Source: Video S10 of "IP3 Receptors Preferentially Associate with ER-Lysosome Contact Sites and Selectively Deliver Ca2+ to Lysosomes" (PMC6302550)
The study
The authors examine how calcium passes between the endoplasmic reticulum (ER), lysosomes and cytosol in cultured human cells, and what IP3 receptors (IP3Rs, calcium channels in the ER membrane) have to do with it.

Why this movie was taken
To observe ER and lysosomes in living HEK cells in which the genes for all three IP3R subtypes were disrupted (HEK-KO), for comparison with wild-type cells. No stimulus or drug is mentioned for this movie. Single merged panel showing part of a cell by TIRF microscopy, which images only a thin layer (about 90-140 nm) near the coverslip. Green: ER marker (EGFP-ER). Red: lysosomes (LAMP1-mCherry). 100 frames; the printed clock (h:min:s.ms) runs from 0 to 4 min 28.29 s, about 2.7 s per frame (the legend says 2.7 frames per second, which does not fit the clock). Scale bar 2 µm.

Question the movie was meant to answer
In cells without IP3Rs, how are lysosomes positioned relative to the ER, and how does this change, if at all, over time?

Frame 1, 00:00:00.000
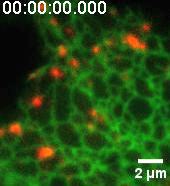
The ER at the base of this HEK cell forms a continuous network of tubules, marked by EGFP-ER, whose meshes enclose ER-free spaces up to nearly 2 µm across. The network is denser toward the cell interior and thins toward the free edge. LAMP1, a lysosomal membrane protein, marks about a dozen bright lysosomes plus fainter ones, which probably lie deeper in the evanescent field or carry less LAMP1. Many sit near the cell margin, and a few elongated signals about 1.5-2 µm long are probably two or more lysosomes side by side.

In other work, ER tubules and lysosomes both ride microtubules and are held together by tethers at gaps of tens of nanometres. Calcium released through IP3Rs can reach high local concentrations there, and lysosomes can take it up. This cell probably lacks all three IP3Rs, so the movie asks whether the two organelles stay together without that release channel.

At the start, the ER is well formed and most lysosomes lie on or against tubules, some with overlapping signal; a few near the margin sit where ER is faint. Proximity therefore seems to survive loss of IP3Rs, but light microscopy cannot resolve a true contact, and one frame cannot separate lasting attachment from chance overlap in so dense a network. Lysosomes that move together with their tubules would argue for attachment.

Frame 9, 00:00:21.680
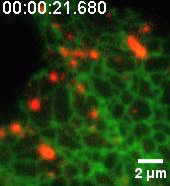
The lysosomes mostly jiggle in place while a few remodel, against an ER that keeps its main meshes and shifts some tubules. Many margin lysosomes moved less than about 0.5 µm in 22 s, which suggests they are held back, by ER tethers or by cytoskeleton or crowding.

The clearest change is a faint LAMP1 link about 2 µm long that appears within roughly 5 s between two lysosomes near the margin and is still there at the end. It could be a row of small lysosomes gathering along one microtubule, or a membrane tubule pulled out by motors. Its signal is nearly even when the link completes at 0:19 but beaded again by 0:22, so neither reading is settled. The large elongated lysosome signal turns and becomes a smoother rod, which now fits either one elongated lysosome or a tightly aligned pair.

Another lysosome brightens beside an ER strand, while a faint one appears inside a large ER-free mesh, so not every lysosome touches ER visible in this thin layer. Association with the ER remains common, but co-movement with individual tubules is not yet shown.

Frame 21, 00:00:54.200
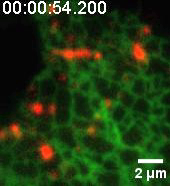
Two lysosome behaviours now separate in this cell: several margin lysosomes stay within about half a micron of where they were, while others move in runs and pauses. One lysosome travels about 2.5 µm inward, covering roughly 1.5 µm in the first 11 s, pausing against the ER for some 16 s, then moving again and ending at the outer tip of a dense ER strand. Stop-and-go movement fits motor transport along microtubules; the pause might reflect ER tethering, a roadblock or motor release.

The large rod shortens by 27 s as a lysosome leaves its inner end, by fission or by departure of a docked neighbour. That body runs about 3 µm inward in 5 s, near 0.6 µm/s, then dims and only creeps. Near 0:49 a margin lysosome that had hardly moved also sets off, covering about 2.4 µm in 5 s alongside the cell edge to reach the next margin lysosome. Retention at the margin can therefore end abruptly.

The beaded LAMP1 structure soon shows a gap from its inner lysosome, and in the last 5 s its cluster straightens into a row about 3 µm long, probably along a microtubule.

The ER reshapes its meshes, yet most lysosomes still lie near it. Mobile lysosomes change ER neighbours, so their proximity need not mean fixed attachment.

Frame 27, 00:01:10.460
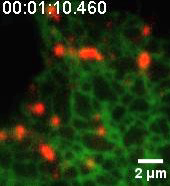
One lysosome appears to run along the dense ER strand into the cell interior, the best evidence so far that the two organelles share a track. The lysosome that had stopped at the strand's outer tip probably covers about 5 µm in 11 s, reaching roughly 0.8 µm/s, a speed typical of motor transport on microtubules. The strand already reaches its inner tip before the lysosome gets there. The lysosome then enters the gap beyond that tip at 1:02, the strand bridges the gap by 1:05, and the lysosome has by then turned aside. The strand loses its sharp outline within about 5 s. The lysosome could have drawn this last stretch of ER along, or both could be following one microtubule; most of the strand was there first, so pulling is unproven.

Near the margin, the LAMP1 row shortens and separates into a round outer lysosome and a compact inner body, with faint signal between them, which fits a cluster of separate lysosomes regrouping; fusion or fission cannot be resolved. The lysosome that had left its place at the margin waits beside its new neighbour throughout. Other lysosomes shift about 1 µm or stay put, and most still lie near ER. If this is the triple knockout, lysosomes can travel along the ER without IP3Rs.

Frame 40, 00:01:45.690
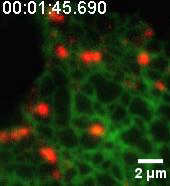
Lysosomes keep exchanging partners here while the ER remodels around them, and one takes another's place. A large lysosome near the margin lengthens by 1:13 and gives off a smaller body, by fission or departure of a docked neighbour; this runs nearly 3 µm inward and is lost by 1:29. Meanwhile the margin cluster sheds a lysosome that covers about 3 µm in 8 s and stops by 1:27 almost where the first body had been. It lingers there against nearby ER for about 16 s, then vanishes as one appears about 1.7 µm away, probably the same organelle leaving. Two lysosomes using one spot in turn suggests a favoured stop, perhaps a microtubule crossing or ER junction.

The lysosome that had been waiting beside a margin neighbour resumes its run, passing a large lysosome at about 0.5 µm/s for nearly 4 µm, and is gone from view by 1:27. The margin cluster is left as a two-lobed pair, and the faint signal joining it to the outer lysosome fades.

Deeper in the cell, two small lysosomes beside a bright ER junction align, then give way within 5 s to one larger, brighter body. They may have fused, but close overlap, a new arrival or movement toward the coverslip would look similar.

Several ER meshes widen, yet most lysosomes still border tubules: proximity persists while partners change.

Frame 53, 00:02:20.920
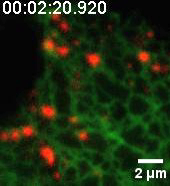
The lysosomes keep meeting and parting without IP3Rs, if this is the knockout, and the ER stays close throughout. The enlarged body beside the bright ER junction gives way within about 5 s to two dimmer lysosomes roughly 1.6 µm apart. This weakens the earlier suggestion of fusion; brief overlap fits better, though rapid fission remains possible. Both then linger against ER for more than 20 s before shifting again.

The two-lobed pair shows a third lobe at 1:51, then shortens into one compact, slightly pointed body by the end. At least three lysosomes may be stacked there; fusion is possible but not shown. Near the margin, a second lysosome appears between 2:10 and 2:15 beside one that shrinks, suggesting separation or a new arrival. Local ER signal rises with it, so membrane may have come along. A row at the margin resolves into three bodies, supporting separate lysosomes rather than a tubule.

Other margin lysosomes barely move while ER meshes reshape, so restraint does not require a fixed ER pattern.

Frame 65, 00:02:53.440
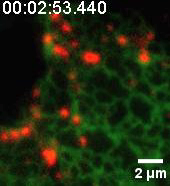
The lysosomes keep regrouping while staying beside the ER, and one apparent merger reopens. The compact cluster body lengthens at 2:32 and by 2:40 again shows two lobes, so lasting complete fusion now seems unlikely.

A second margin lysosome, nearly still since the start, comes apart. It lengthens, and between 2:32 and 2:37 a dimmer body moves nearly 1 µm out to the margin while the brighter part ends about 1 µm further inward. Opposed motor pulls on one organelle could do this, as could two docked lysosomes leaving in opposite directions.

On the far side of the cell, a companion lysosome nears its brighter neighbour and is no longer distinct by 2:42. That neighbour stretches toward the free edge at 2:48, and by 2:53 a lysosome lies about 2 µm away in that direction. Passage past the neighbour is plausible, though another could have arrived.

In contrast, one small lysosome stays at the inner end of a thick ER strand for the whole 32 s, while the bright junction nearby spreads out. This suggests local tethering or a shared microtubule, and, if this is the knockout, such lasting proximity does not need IP3Rs.

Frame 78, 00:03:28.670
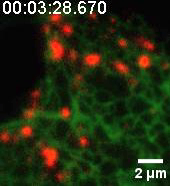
Two kinds of lysosome traffic stand out: fast runs and exchange between neighbours. A small LAMP1 body appears on one side of a large lysosome at 3:04. By 3:09 a bridge spans from its other side to the margin lysosome about 2.5 µm away; by 3:17 the bridge has left the large body and trails from the margin lysosome, which ends larger. A passing vesicle docking or fusing fits this, but a transient tubule is possible.

The lysosome at the ER strand's inner end leaves by 3:04, so its tethering was temporary; one appears about 3.3 µm inward, possibly the same. A probable outward run brings an elongated lysosome about 3.6 µm from the interior in the last 5 s, near 0.7 µm/s, as expected for motor transport.

Another lysosome stays nearly still as ER thickens into a strand linking it to the margin. Here the ER reorganises around the lysosome, so proximity can persist, probably without IP3Rs.

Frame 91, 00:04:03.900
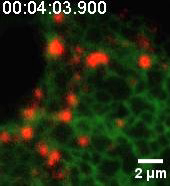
The lysosomes again swap partners, and the longest pairing here falls short of clear fusion. The elongated lysosome that had probably run outward covers most of a gap of over 2 µm within about 5 s and meets a large neighbour at 3:37. The two partly separate at 3:42–3:45, rejoin by 3:47 and stay together for the remaining 16 s. The joined body bends but never rounds up, so repeated docking, perhaps with slow or partial fusion, fits better than complete fusion.

The large margin lysosome releases a smaller body by 3:34, by fission or a docked neighbour's departure. That body travels about 3.4 µm inward over 30 s, mostly before 3:47, then settles beside the nearly still lysosome. Meanwhile a dimmer lysosome joins the margin body by 3:58. Near the lower margin, another large body puts out an arm from about 3:34 that is nearly separate by 4:01, so it probably holds more than one lysosome.

The ER strand linking the still lysosome to the margin lasts through to 4:03, only slightly dimmer. Attachment along it could help hold the lysosome, as could other ER contacts, the cytoskeleton or crowding. A small lysosome also lingers about 30 s on interior tubules, so proximity persists, probably without IP3Rs.

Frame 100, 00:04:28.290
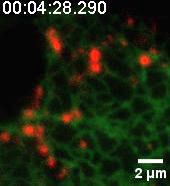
The longest lysosome pairing now looks like docking rather than full fusion. The joined body swings through nearly a right angle as a unit, then by 4:25 narrows at its waist into two round lobes, still together about 41 s after they rejoined. Two adhering lysosomes would do this, though a narrow membrane connection remains possible. The lobes are now about equal whereas the partners were not, so membrane may have passed between them, or the lobes may not match the original two bodies.

Elsewhere, the lysosome beside the nearly still one shifts about 1.2 µm around it and ends against its interior side, while the still one moves only about 0.25 µm and keeps its ER strand to the margin. Near the lower margin, the large body resolves into three lysosomes by 4:09, so it was a cluster or divided. One of them passes its neighbour and travels about 2.5 µm outward in 19 s to a margin lysosome, slowly enough to suggest interrupted transport. The small lysosome on interior tubules has left by 4:09, so that association was temporary.

ER meshes keep reshaping, yet most lysosomes end near tubules. If this is the knockout, proximity to ER persists without IP3Rs for 4.5 min; calcium transfer is not measured here.

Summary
The ER and lysosomes at the base of this cell share a crowded, moving space: the ER is a network of tubules, and LAMP1-marked lysosomes sit among them or travel past, probably on microtubules. At the start, most lysosomes lie on or beside ER, many near the cell margin. Some stay within about half a micron for tens of seconds, probably restrained by tethers, cytoskeleton or crowding. Others run and pause; one probably reaches 0.8 µm/s along a dense ER strand between 0:54 and 1:05, and another parks for about 20 s before running on at 0.5 µm/s. Lysosomes also meet and part: a LAMP1 row about 3 µm long forms by 0:54 and later regroups, an apparent merger is two-lobed again by 2:40, a large body resolves into three lysosomes by 4:09, and a pair joined from 3:47 is two-lobed at 4:28. Meanwhile the ER reshapes its meshes, and a strand linking a nearly still lysosome to the margin thickens by 3:17 and lasts to the end. ER dimming is probably partly bleaching, so it does not show ER loss.

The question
The movie answers this partly. If this is the triple knockout, most lysosomes lie on or beside ER tubules from 0:00 to 4:28, so proximity does not require IP3Rs. About 82% of detected lysosomes have ER within 0.16 µm, against 60% of random spots; in the companion wild-type cell (Video S9) the values are 82% and 54%. Signal spreading between the two markers may inflate this: outside the lysosomes' own outline, ER covers 33% of their surroundings against 30% around random spots (wild type 34% and 29%). Much of the visible proximity could therefore be chance in a dense network, and the two cells look alike. General proximity persists while individual neighbours change, with exceptions at the margin and inside meshes. The movie cannot show true contacts, because gaps of tens of nanometres are unresolved and TIRF misses ER above the layer. With one cell of each genotype, a modest change in distance or contact lifetime cannot be excluded, and calcium is not measured.

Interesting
1. Two lysosomes touch, partly separate, then stay joined for about 41 s, swing as a unit and end two-lobed (3:37–4:28). They are probably adhering, or joined by a narrow neck; I am fairly sure of the pairing, not the mechanism. Loading lysosomes with two dyes would test content mixing, and correlative electron microscopy the membranes.

2. A lysosome probably runs along a dense ER strand, and the strand bridges the gap beyond its tip just after the lysosome enters it (0:54–1:05). It may pull ER, or both may follow one microtubule; confidence is moderate to low. Faster imaging with labelled microtubules, then nocodazole or kinesin/dynein inhibition, would help.

3. Many of the brightest lysosomes stay near the margin, where ER signal is weakest. Peripheral retention may depend more on cytoskeleton than ER; the pattern is clear, the cause uncertain, since TIRF depth affects both signals. Three-dimensional imaging, actin disruption and loss of ER–lysosome tethers in both genotypes would separate these.

